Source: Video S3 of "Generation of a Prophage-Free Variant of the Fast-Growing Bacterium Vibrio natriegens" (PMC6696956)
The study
The authors remove two predicted prophage regions, VNP1 and VNP2, from chromosome 1 of the marine bacterium V. natriegens ATCC 14048, and compare the resulting strain (Δvnp12) with the wild type (WT) under normal and stress conditions.

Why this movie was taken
It is part of the stress tests. Cells grow in microfluidic chambers at 30°C under phase contrast (cells dark, no fluorescent marker). Four panels, left to right: WT in BHIN (rich medium with added salt); Δvnp12 in BHIN; WT in BHIN + mitomycin C (MMC); Δvnp12 in BHIN + MMC. MMC (0.5 µM) is a DNA cross-linking, DNA-damaging agent; DNA damage can reactivate prophages in bacteria. A label at the right says the medium is changed to distilled water (ddH2O) after 90 min, a hypo-osmotic stress; it appears to apply to all four panels. Each panel has its own clock in minutes, differing slightly, from about 0 to 131-136 min. Many frames are repeats. Scale bars 5 µm.

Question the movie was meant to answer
How do cells with and without the two prophages, grown with or without MMC, look and behave before and after the change to distilled water?

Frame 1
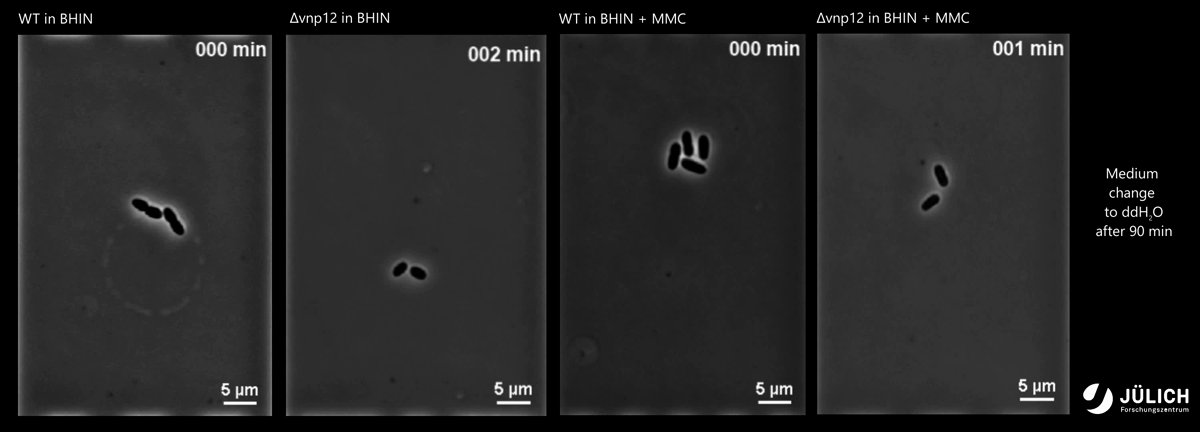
Each chamber holds the founders of a *Vibrio natriegens* microcolony, a salt-loving marine rod that is among the fastest-dividing bacteria known. All four groups look intact: the cytoplasm is dense enough to appear solidly dark in phase contrast, so the envelopes are holding their contents. The untreated wild-type cells are clearly in the division cycle, since both rods are pinched at midcell where the septum is closing. The untreated Δvnp12 chamber starts with two short cells, probably recent sisters, while the MMC chambers hold four wild-type and two Δvnp12 rods of ordinary length. No filamentation or lysis is visible yet, as expected if cross-links have had little time to block replication. Founder numbers differ, so later colony size alone cannot rank the strains.

The wild type carries VNP1 and VNP2 in its chromosome. In well-studied prophages such as lambda, a repressor keeps lytic genes silent until DNA damage activates RecA and the repressor is cleaved; phage holins and endolysins then break open the host. MMC tests for that switch, with Δvnp12 separating prophage killing from DNA damage itself. Distilled water will later drive water into salt-adapted cells, testing whether wall and membrane withstand the sudden rise in turgor.

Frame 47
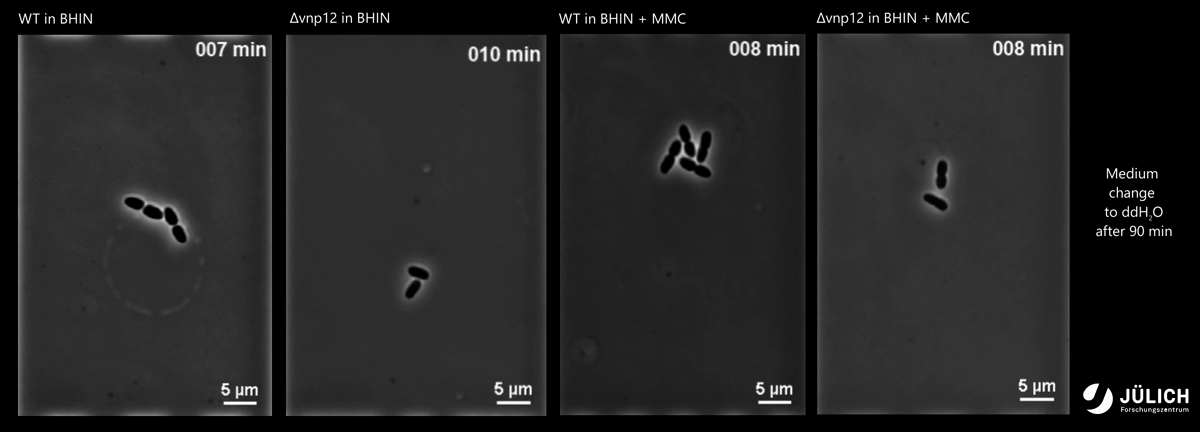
The untreated wild type finishes the divisions it had begun: both midcell pinches deepen to a clear gap by about 5 min, leaving four short cells that stay end to end in a bent chain. Septal wall has presumably closed and been split between the sisters. The two untreated Δvnp12 cells spend the same minutes elongating without constricting, which fits newborns at an earlier cell-cycle stage rather than a strain difference. They also pivot around each other, so they are only loosely held.

MMC has not yet stopped growth or division. The four wild-type rods lengthen and develop midcell waists, and one of the two Δvnp12 rods constricts too. These cells were probably already committed to division, with chromosomes largely copied and the FtsZ-based machinery in place. In *E. coli*, the SOS response blocks FtsZ once damage accumulates; here any such arrest is not yet visible. No cell lyses, so nothing yet indicates prophage killing.

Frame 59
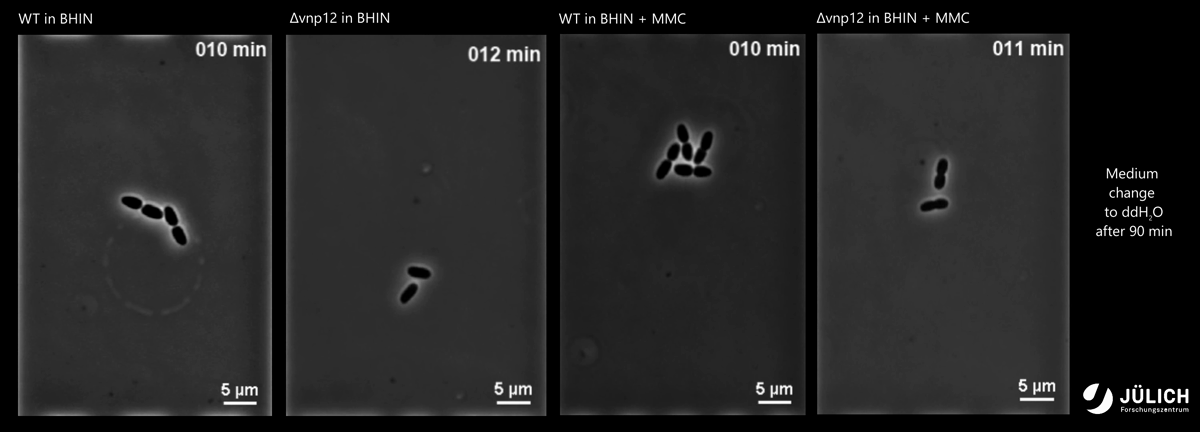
Cell division is still proceeding under MMC in both strains, so DNA damage has not yet stopped septation. In the wild type, the four waisted rods are resolving into eight short bodies, and the deepest constrictions now look like gaps between sisters. In Δvnp12, the first rod's waist deepens, and its neighbour, nearly smooth-sided 3 min earlier, now has a midcell pinch. That new constriction means the envelope-building machinery can still begin to narrow this cell, although its FtsZ ring may have assembled before much damage accumulated. The neighbour also swings round, so it is only loosely held.

Without MMC, the four wild-type daughters lengthen slightly as they begin their next cycle, and the two Δvnp12 cells elongate without a clear waist. The treated cells are therefore ahead of untreated Δvnp12 in division, probably because the founders started at different cycle stages. All cells stay dense and intact, with no sign of prophage-driven lysis.

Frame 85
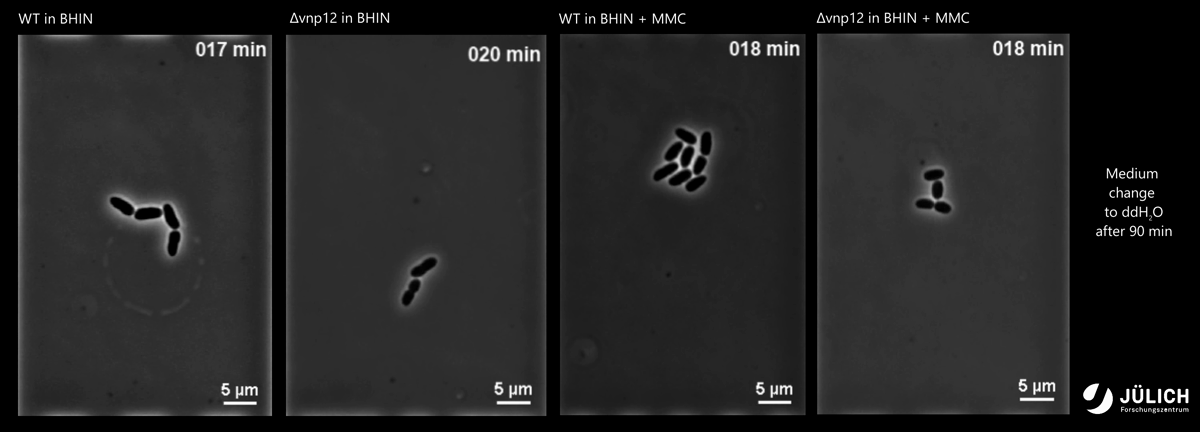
MMC-treated cells of both strains have now completed their first division. In Δvnp12, two rods have become four cells: the upper pair kinks sharply between 16 and 18 min, leaving one sister nearly crosswise to the other, while the lower pair bends at its junction. Such free hinging fits a sealed septum whose shared wall has been mostly cut, probably by amidases. The eight treated wild-type cells swing from end-to-end pairs into a side-by-side cluster and lengthen, so biomass synthesis continues despite MMC.

Without MMC, the wild-type daughters elongate, and faint waists appear in some by 17 min, about 12 min after their last separation, as expected for such a fast-growing species. Untreated Δvnp12 now constricts too, deeply in one cell and slightly in the other, which supports the earlier reading that these cells were simply younger in their cycle. All cells remain dense. The informative test of MMC is the next division, which depends more on replicating damaged DNA.

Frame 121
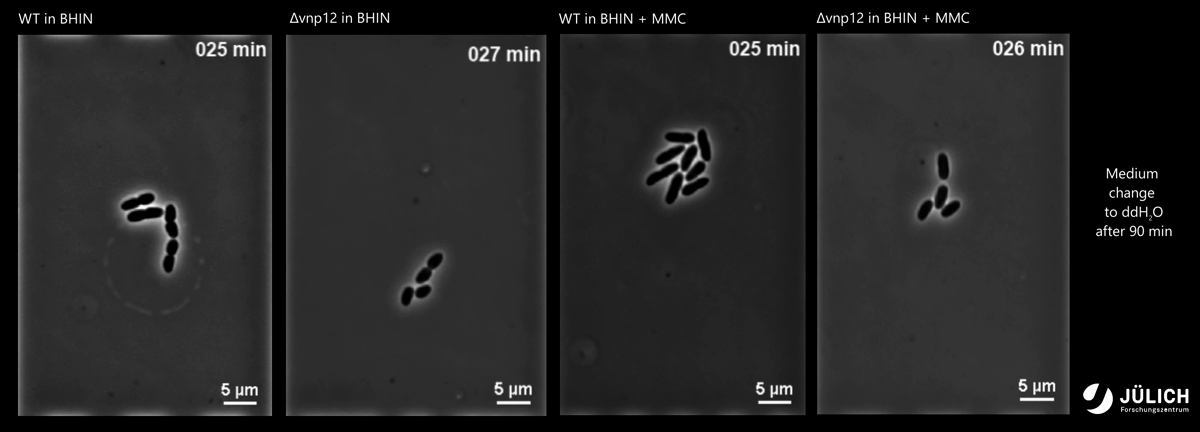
Untreated wild-type cells are entering their second division about 20 min after the last separation. The waists deepen unevenly, starting with the cell at the free end of the chain. By 25 min it and its neighbour are strongly pinched, while the other two are less constricted, so even close relatives are drifting out of step. Those two also fold from end-to-end to side-by-side between 22 and 25 min, suggesting that their old pole contact acts as a flexible hinge. Untreated Δvnp12 completes its first division, giving four short cells, so losing the prophages does not prevent septation.

Under MMC, the eight wild-type cells keep lengthening, and by 25 min the two outer cells at the lower side of the cluster show shallow waists, while most of the others remain smooth. They are roughly 15–17 min past separation, against about 12 min when the first faint waists appeared without MMC, so a slight SOS-type delay is possible, but division is not generally blocked. The four Δvnp12 cells swing apart and lengthen modestly; they divided later, so their smooth sides are not yet informative. No cell has lysed.

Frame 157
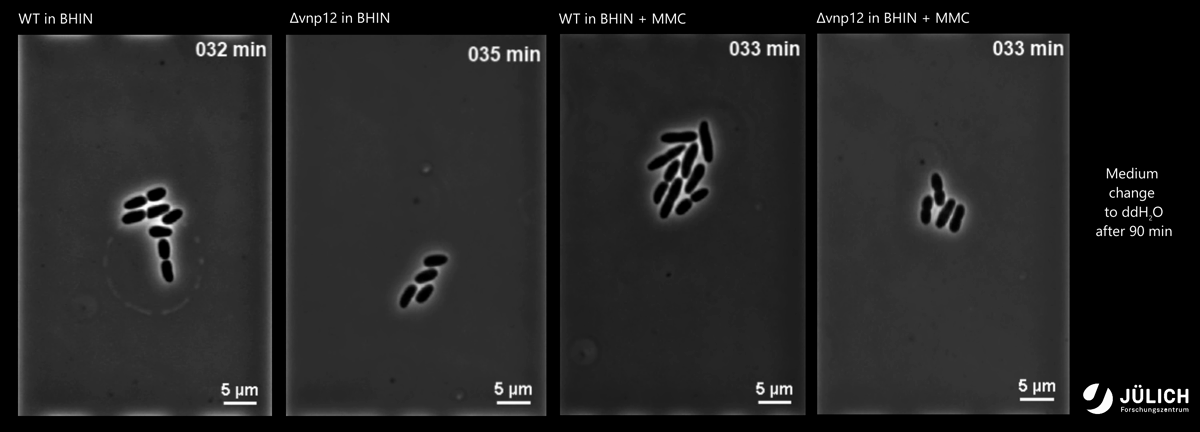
Untreated wild-type cells complete their second division: the four waisted cells resolve into eight between about 27 and 32 min, roughly 25 min after the previous separation. The daughters then hinge apart; one pair in the straight chain folds so that one sister turns crosswise by 32 min, probably as amidases sever the last shared wall while growth pushes the cells past each other. The four untreated Δvnp12 cells only lengthen, as expected so soon after their own division.

Under MMC, division is becoming uneven rather than stopping. In the wild type, two outer cells at the lower side complete a second division, the first by 28 min and the second between 30 and 33 min, taking the colony from eight to ten bodies, while the other six lengthen without a completed septum. This argues against a general SOS delay; damage or repair probably varies between cells. In Δvnp12, the upper cell develops a waist by about 31 min and both it and the cell at the left flank are deeply constricted by 33 min, so this strain too can begin a second constriction. All cells remain dense, without lysis.

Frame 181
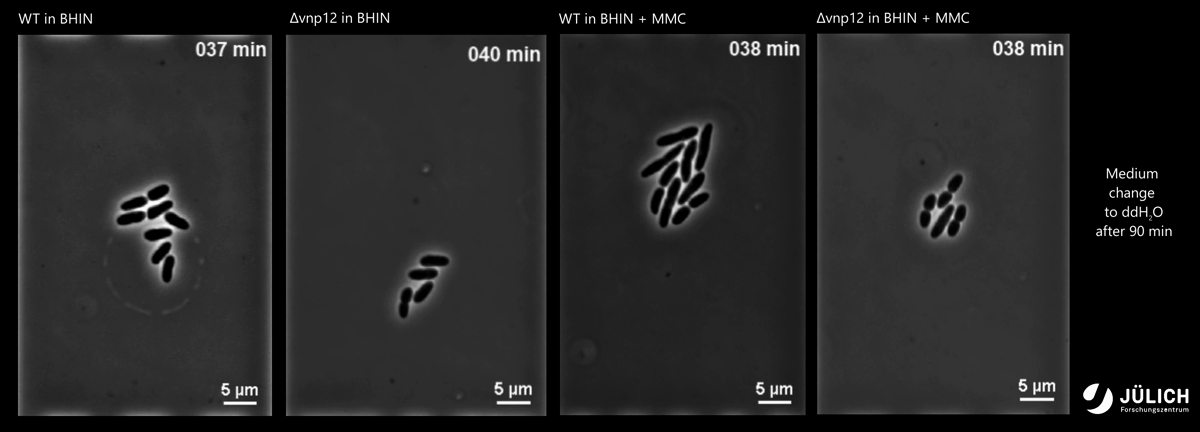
Δvnp12 under MMC is now going through its second division, about 20 min after the first. The upper cell's waist closes to a gap between 33 and 38 min and its daughters shift apart, while the cells on both flanks split or become deeply pinched. The fourth cell, between them, only lengthens and stays smooth, so the first sign of delayed division appears in a strain without VNP1 or VNP2. The divisions that succeed are weak proof of tolerance: fast-growing bacteria often overlap replication rounds, so much of the DNA being segregated may have been copied before heavy damage.

Treated wild type remains mixed. Its upper-edge rods keep lengthening, the topmost with only a shallow waist, and are now longer than untreated cells; an inner rod becomes clearly pinched by 38 min, and the lower relatives are short. Local SOS arrest of division is plausible, but early prophage activity cannot be told apart from it.

Without MMC, the eight wild-type cells elongate and loosen their end-to-end contacts; one swings sharply between 35 and 37 min. Untreated Δvnp12 also lengthens, and its lowest cell constricts clearly by 40 min, starting the second division. All cells remain dense, with no lysis.

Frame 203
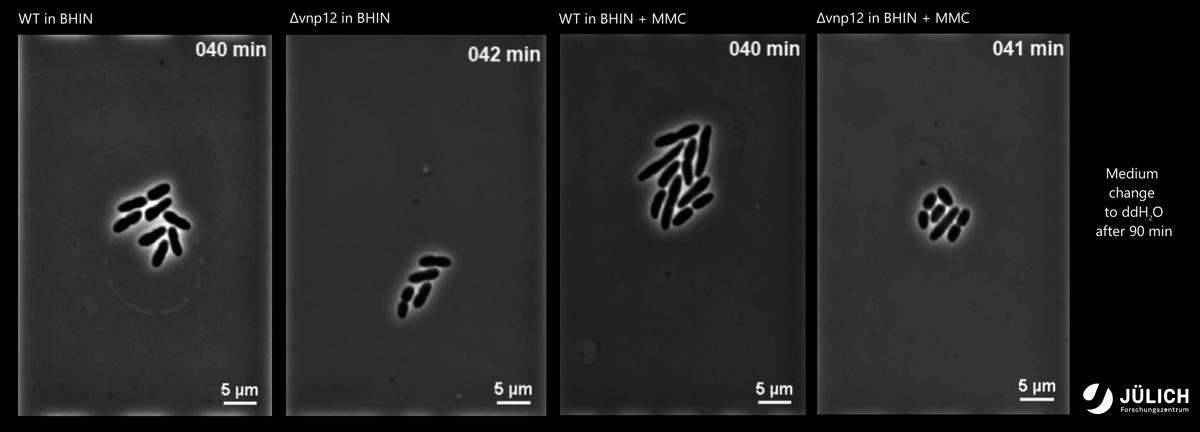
Cell separation, more than new division, reshapes the untreated colonies over these roughly 3 min. In the wild type, the three-cell tail collapses from an end-to-end chain into a side-by-side fan within a single imaging step. A fold that fast is a mechanical release rather than growth: cells lengthening against each other probably buckle the weak pole contacts. Several of the eight cells also become faintly waisted by 40 min, about 8–12 min after separation, so a third round of constriction is starting on the earlier schedule.

Under MMC, Δvnp12 shows the same release. The upper daughters leave their line and pack beside their relatives, so the second division is complete in three of the four cells: six short bodies now surround one long, undivided rod. Untreated Δvnp12 narrows its lowest cell further, and faint waists begin in others.

MMC-treated wild type is not fully blocked either. The inner pinched rod separates into two by 40 min and the topmost rod gains a clear waist, while two other upper rods stay long and smooth, so delayed division is plausible for those cells only. No cell lyses.

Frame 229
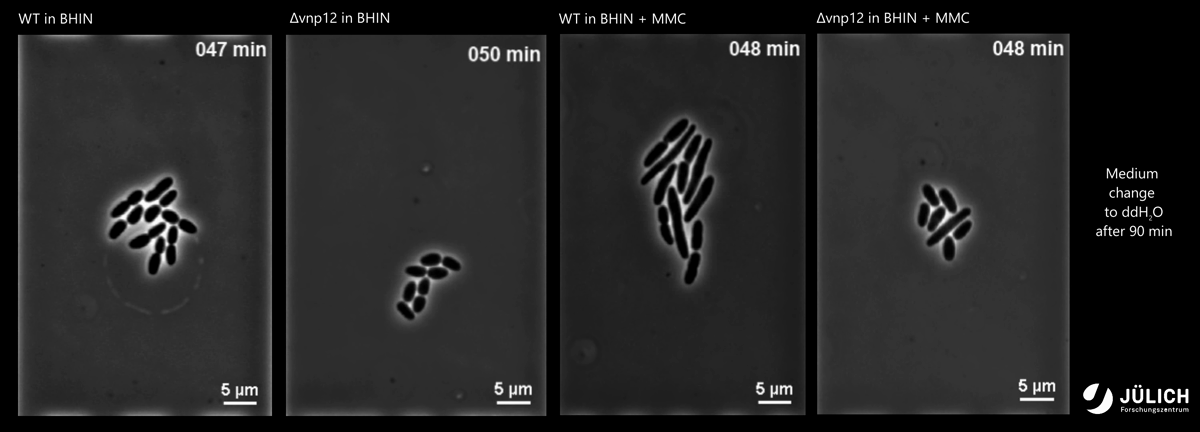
MMC is now visibly uncoupling growth from division in some cells of both strains. In the wild type, several rods keep lengthening without a clear septum, while relatives still divide: the upper waisted rod splits by 45 min, and a short cell at the lower left edge is pinched by 48 min. The two lower cells then swing into a tail as the colony lengthens, probably pushed by growing neighbours.

Treated Δvnp12 still has seven bodies. Its one long, smooth rod extends further among the short sisters by 48 min. A delay without VNP1 and VNP2 favours the host's damage response, probably SOS inhibition of FtsZ, over prophage genes as its necessary cause.

Untreated cells serve as the comparison. The wild type is finishing its third division, about 15–20 min after the second, and Δvnp12 reaches about eight cells in its second. No cell lyses.

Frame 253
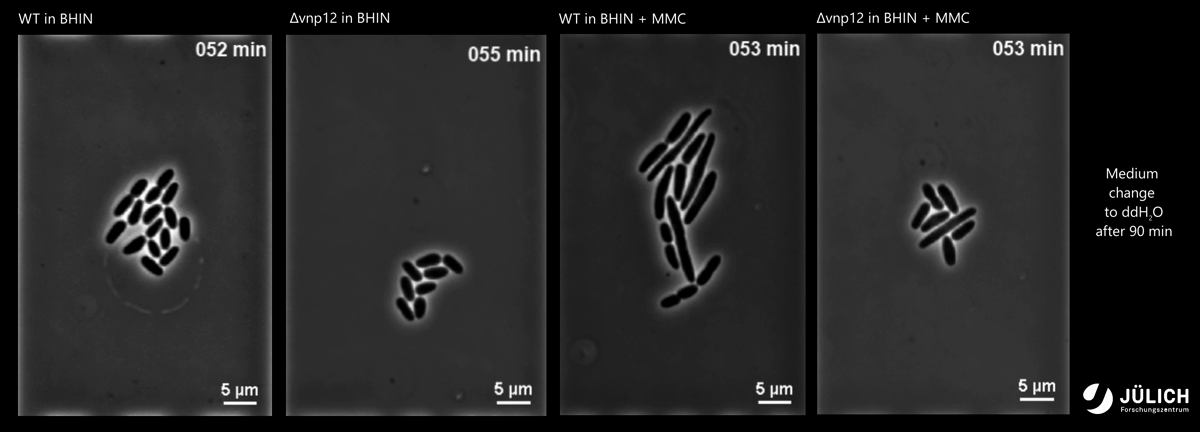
Growth continues at full speed in MMC-treated cells that have stopped dividing, so biosynthesis survives while septation lags. The central wild-type filament lengthens by roughly a fifth to a quarter in 5 min, with no completed septum. At that pace mass would double in about 15–18 min, close to the untreated division interval. One upper rod also extends past its neighbours. The lowest cell still divides: its existing pinch deepens to a near-gap by 53 min as the tail swings crosswise at the filament's tip, probably pushed by its elongation. The two short cells beside the filament are small because they have only just separated; they too lengthen. Relatives therefore differ in division rather than in growth.

Treated Δvnp12 also lengthens its undivided rod, with a second, shorter rod growing alongside and no completed new separation, although one upper cell is clearly waisted by 53 min. This again supports a host block on division in some cells rather than a need for VNP1 or VNP2, though the prophages could still add to it.

The untreated wild type loosens into separate short cells, its lower ones turning crosswise, while Δvnp12 stays near eight and elongates between divisions. No cell lyses.

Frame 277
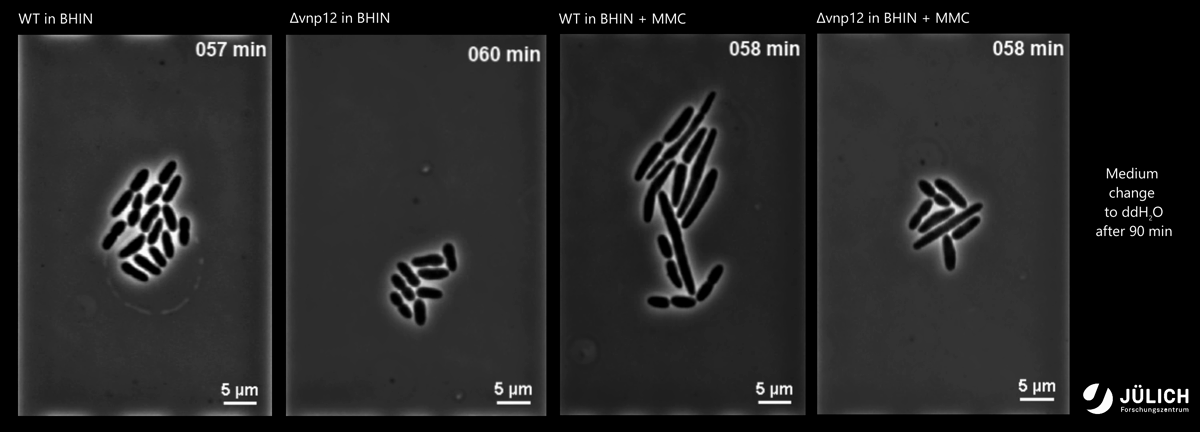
Untreated cells of both strains are starting another round of division, while the most delayed MMC-treated cells only lengthen. The wild type, now about 16 cells, lengthens and forms new waists; one inner cell goes from a shallow waist to nearly a gap between 52 and 57 min, and others at the colony edge narrow. Its lowest cells swing into parallel alignment between 55 and 57 min, probably pushed by growing neighbours. Untreated Δvnp12 narrows several cells by 60 min, about 15–20 min after its second division, so losing the prophages does not noticeably slow its cycle.

Under MMC, the longest rod in each strain gains roughly a fifth to a quarter in 5 min without a completed septum. Total cell area has doubled about every 21–24 min in all four chambers so far, so neither MMC nor VNP1 and VNP2 is yet costing biomass synthesis. Relatives still divide in both strains: the lowest wild-type pinch resolves into two aligned cells and the other tail cell is waisted, while the waisted upper Δvnp12 cell splits into unequal daughters by 58 min and the cell at its left flank pinches. All cells stay dense, so if prophages have been induced, they have not yet caused visible lysis.

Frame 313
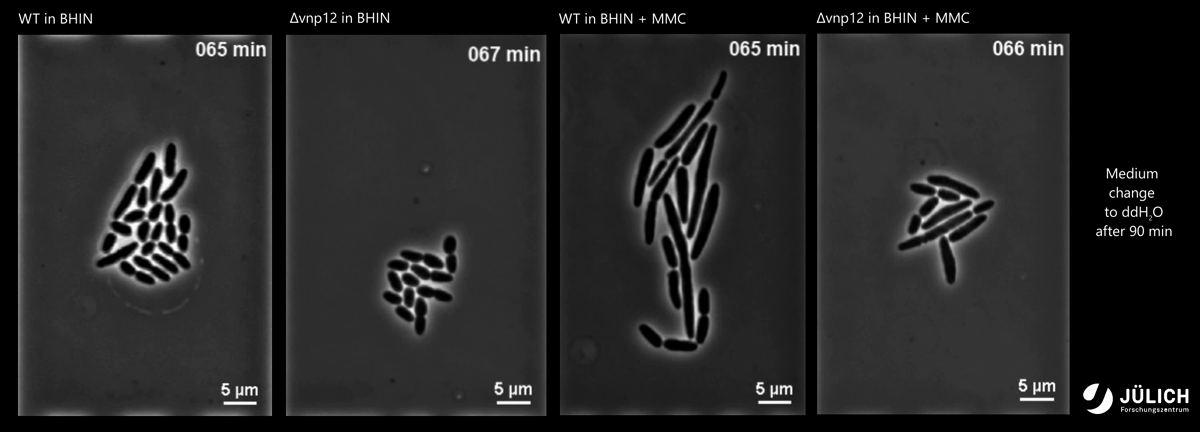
MMC widens the gap between growth and division without stopping either. The central wild-type filament lengthens by more than a third in about 7 min without a clear septum, a mass doubling time near 15–18 min. Its advance, and growth of the cells beside it, probably drives the folding of the lower tail, whose waisted cell meanwhile resolves into two. A long rod at the upper tip is pinched by 60 min and reaches a near-gap by 65 min, so delayed cells can resume septation, perhaps after repair weakens the SOS block. The two short cells beside the filament lengthen as well.

Treated Δvnp12 shows the same return. Its left-flank cell splits by 61 min, and the longest rod cuts off a short cell from one end by about 63 min and becomes notched near its other end. Septa placed near the ends of a long rod are expected when a filament that has skipped divisions starts dividing again. The lone lower cell and several neighbours still lengthen undivided, so delay and recovery coexist without VNP1 or VNP2.

Untreated cells finish many of the pinches seen earlier, giving roughly 25 wild-type and 15 Δvnp12 cells. A few wild-type rods at the edge remain longer, so division timing varies without damage too. No cell lyses.

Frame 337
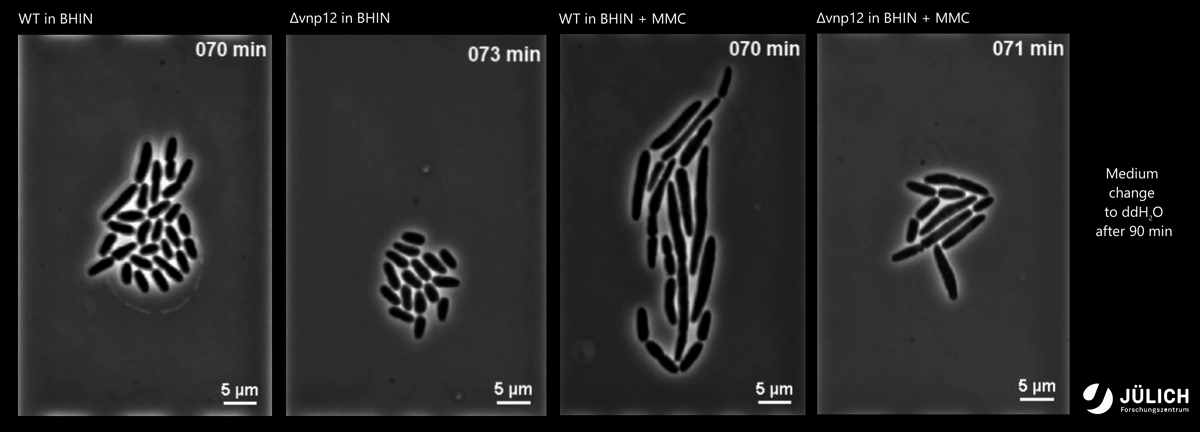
MMC-treated wild-type cells continue septation in places while their undivided relatives keep elongating. A rod at the left edge, still smooth at 65 min, is pinched by 68 min and almost split by 70 min; the upper of the two short cells beside the central filament also gains a waist. Septation may be returning as repair eases the SOS block, or these cells may simply have carried less damage. The filament itself lengthens by about a fifth in 5 min without a clear septum. Its tip probably drives the tail from a hooked chain into a V around it, which supports the earlier pushing explanation.

Treated Δvnp12 rods lengthen too, including the lone lower cell, while septation spreads. The notch near the lower-left end of the long rod deepens until the end piece is almost separate, as an off-centre septum would, and the long upper rod begins to narrow by 71 min.

Untreated wild-type cells elongate, some with new waists. Untreated Δvnp12 folds its protruding pair into the cluster between 70 and 73 min, again a release of weak pole contacts. No cell lyses, so MMC has still not exposed prophage killing.

